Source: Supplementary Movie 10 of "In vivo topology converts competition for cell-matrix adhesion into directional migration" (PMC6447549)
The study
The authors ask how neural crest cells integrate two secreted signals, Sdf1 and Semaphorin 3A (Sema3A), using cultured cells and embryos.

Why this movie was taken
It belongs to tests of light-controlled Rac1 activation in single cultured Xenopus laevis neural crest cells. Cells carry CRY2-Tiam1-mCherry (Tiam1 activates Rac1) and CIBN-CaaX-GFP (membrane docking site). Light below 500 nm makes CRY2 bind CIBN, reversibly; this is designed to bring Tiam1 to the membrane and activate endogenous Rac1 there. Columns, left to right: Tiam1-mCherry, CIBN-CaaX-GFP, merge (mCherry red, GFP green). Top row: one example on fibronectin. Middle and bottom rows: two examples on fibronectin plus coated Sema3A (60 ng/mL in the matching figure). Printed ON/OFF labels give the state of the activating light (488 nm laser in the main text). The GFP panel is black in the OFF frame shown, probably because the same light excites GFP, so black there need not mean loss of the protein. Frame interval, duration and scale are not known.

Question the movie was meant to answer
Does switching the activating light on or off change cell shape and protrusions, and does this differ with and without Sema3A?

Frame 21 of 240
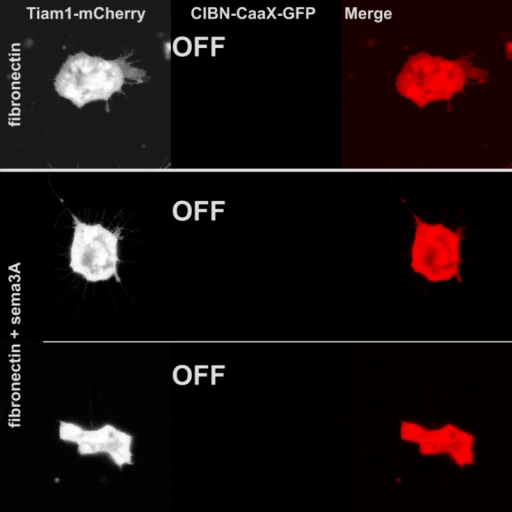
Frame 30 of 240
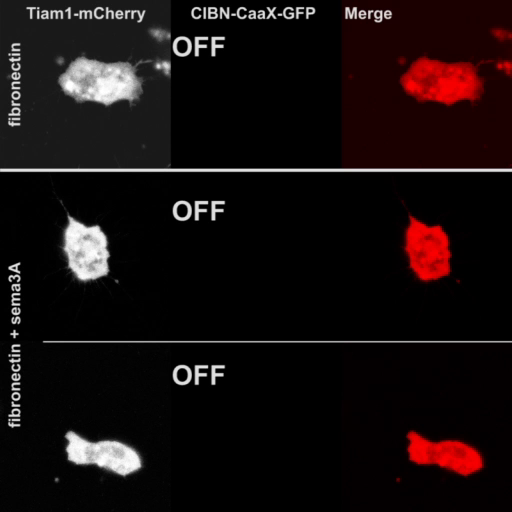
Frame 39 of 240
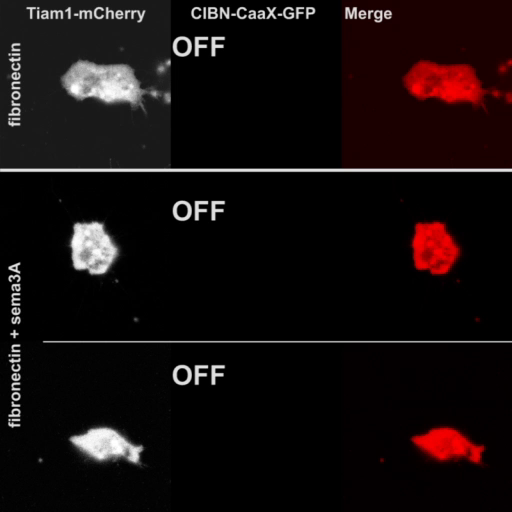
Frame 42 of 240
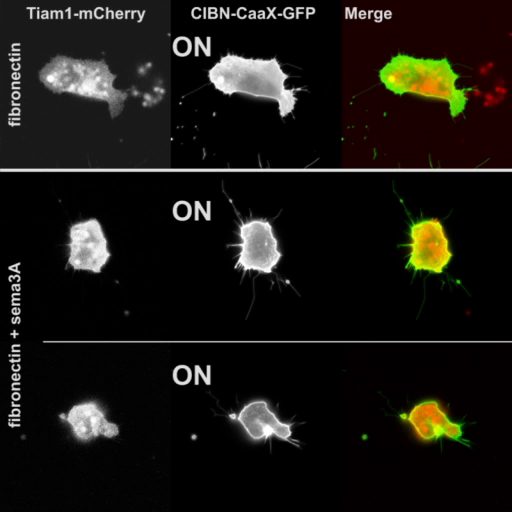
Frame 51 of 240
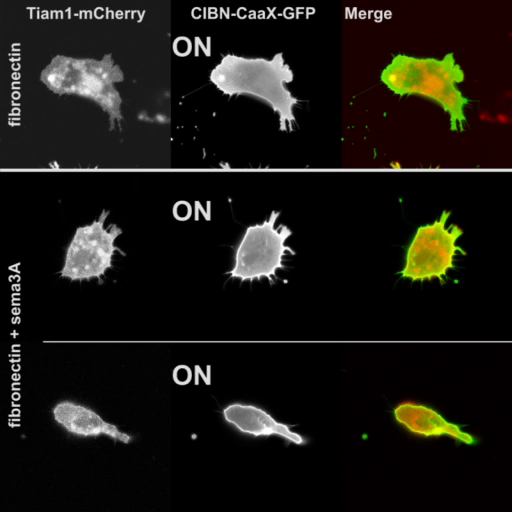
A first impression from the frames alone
The front collapses in the dark as granular Tiam1-positive bodies reach it. Seen: Tiam1-positive, CIBN-poor bodies enter from frame 25, lie beside the leading edge by about 30-39, and pass along it until about 57. The cell's lamella breaks into spikes in the same interval, and the next lobe (42) forms at the lower corner. Known: Xenopus neural crest cells collapse protrusions on contact with one another (contact inhibition of locomotion). Inference: touch or obstruction, not only falling Rac1, could explain the dark stall on fibronectin. The notes do not consider these bodies. They may be a fragment of a cell, a cell lacking CIBN, or autofluorescent yolk or debris.

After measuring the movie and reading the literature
Cell front starts shrinking before granular neighbour touches
In one crawling frog neural crest cell, the broad front began to shrink minutes before a drifting granular object reached it, and the same cell lost its front again in light and in a later dark period with nothing touching it, so touch is not needed for the loss and any effect of touch on where the cell next protruded is untested.

The question is whether a fibronectin cell lost its front in the dark because a granular object touched it. The decisive controls, brightfield and isolated fibronectin cells taken through the same dark period, are not in the movie; this is one cell and one contact.

The object is real. It enters at frames 18-21 and by 42-45 is a ring of granules, like a rounded yolky cell or remnant. It lacks CIBN-GFP; whether its red signal is Tiam1 or autofluorescence is unknown. A round granular object also lies near a fibronectin cell in Movie 11, in green.

Two traps matter. The file holds each image three times and plays twice; pictures are one minute apart, so the first dark period has 12 images. And the field shifts by 22 px left and 6 px up exactly when light returns.

After correction, the loss starts before touch. Signals of cell and body are separate at 24, ambiguous at 27, joined from 30. Area falls by 68 +/- 10 px per image before and 81 +/- 8 after. The upper front withdraws between 21 and 27 and then holds during first contact, while the lower front advances into the body. The body's unlabelled rim might reach further than its granules, and the loss is fastest in this period, so some contribution of contact is not excluded.

Contact is not needed for such a loss. The same cell lost most of its upper lamella in light (63-84, 404 to 72 px) and again by the end of the second dark period (2 px), with no granular body and the neighbour at least 25 px away at sampled images. In Movie 11, under constant light, 2 of 2 fibronectin cells also lost lamella. This equally weakens darkness as the cause: area ended lower in 2 of 2 dark periods, but the front advanced for six dark images first and also shrank in light. Spontaneous collapse is reported in isolated neural crest cells.

Locally, the facing edge becomes concave, a bridge thins and breaks, and the first lobe at 42 forms at the lower corner; the facing edge regrows as the gap opens. That resembles published contact inhibition. But spikes were already at that corner, light had just returned, and a Sema3A cell with no such body grew with similar delay.

The paper says control cells protrude regardless of light and plots similar areas; no passage found mentions the body. One cell does not contradict that. The description is partly right; contact as cause is untested and unlikely to be the main one. Interest is low.

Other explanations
A. Contact inhibition is the main cause of the loss: about 12%. For: filopodia reach the body at 27-30, edge concave at 36-42, a bridge forms at 36-39, thin at 42, gone by 48. Against: onset before contact, little slope change, losses without contact.
A'. Contact as a local contribution to shape and to where the next lobe forms (a subset that can coexist with the best explanation): about 30%. For: first lobe at the lower corner; facing edge x 130, 130, 134, 140, 148 as gap opens 3, 4, 11, 16, 33 px at 42-54. Against: light returns at 42, Methods state a 2-3 min gap after illumination, and a Sema3A cell with no such body grows with similar delay (2143, 2270, 2633, 2894 at 42-51). The lower spikes already existed at 36-39, so the lobe may simply extend them. 
B. Falling Tiam1/Rac1 in the dark as the main cause: about 25%, part of the 65%. For: 2 of 2 dark periods end with less area; the paper's control cell shows Tiam1 cytoplasmic at 7 and 14 min after light off. Against: six images of frontal advance in the dark (edge 109 to 142, 6-24), lamella loss in late light, and a dark upward lobe at 99. On Sema3A, 1 of 2 cells shrank strongly (3706 to 2315, 6-39), the other little (2440 to 2185); in the second dark the latter grew first (2326 at 87, 2587 at 90) before shrinking.
C. Light-independent cycling or tumbling: about 40%, part of the 65%. For: losses in light here and in Movie 11; tumbling reported in isolated cells (PMC2913244).
D. Body in another plane or mere obstruction: about 10%. For: haze. Against: signals joined at every threshold from 30, though blur can also join them.
E. Display artefact: <3%; the field jump comes after the loss.

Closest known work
Nearest: PMC5988567 (opened by keyword). Same: colliding Xenopus neural crest cells collapse protrusions toward the contact, form new ones away, the contact thins, cells separate. Differs: two crawling cells, no light control. Left as new: only a possible contact with a rounded, CIBN-negative granular body during light-controlled Tiam1, in one event with cause untested.
PMC4552721 (opened by keyword): local photoactivated Rac1 or dominant-negative Rac1 in neural crest controls protrusion and separation. Differs: local light and known partners.
PMC2913244 (opened by keyword): N-cadherin contact lowers Rac1 at the contact; single cells stop and collapse protrusions when tumbling; free PBS beads are ignored.
PMC3877381 (opened by keyword): cadherin-11 in contact inhibition.
PMC6447549 (source).
Searches on beads/debris and yolk autofluorescence gave no closer match; none of their other hits was opened.

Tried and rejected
Rejected: collapse timed to first contact. Rejected: large real jump of the cell at 42 (mostly field shift). Withdrawn from my first draft: darkness as the committed cause and the second dark period as a clean no-contact control for it, because most of the upper lamella was already lost in light (404 to 72, 63-84) and it transiently regrew in the dark. What remains is that losses occur without contact.
Failed methods: automatic watershed mis-assigned lamella at 15, 21, 54, 57; a check crashed. Checks rely on hand-drawn boxes excluding the bodies. 
Unsettled: granule identity. Granule red stayed 109, 109, 108 at 42-48 while the cell fell 187 to 168, confounded by focus and redistribution. Movie 11's round granular object is in green, so shows only that such objects occur.

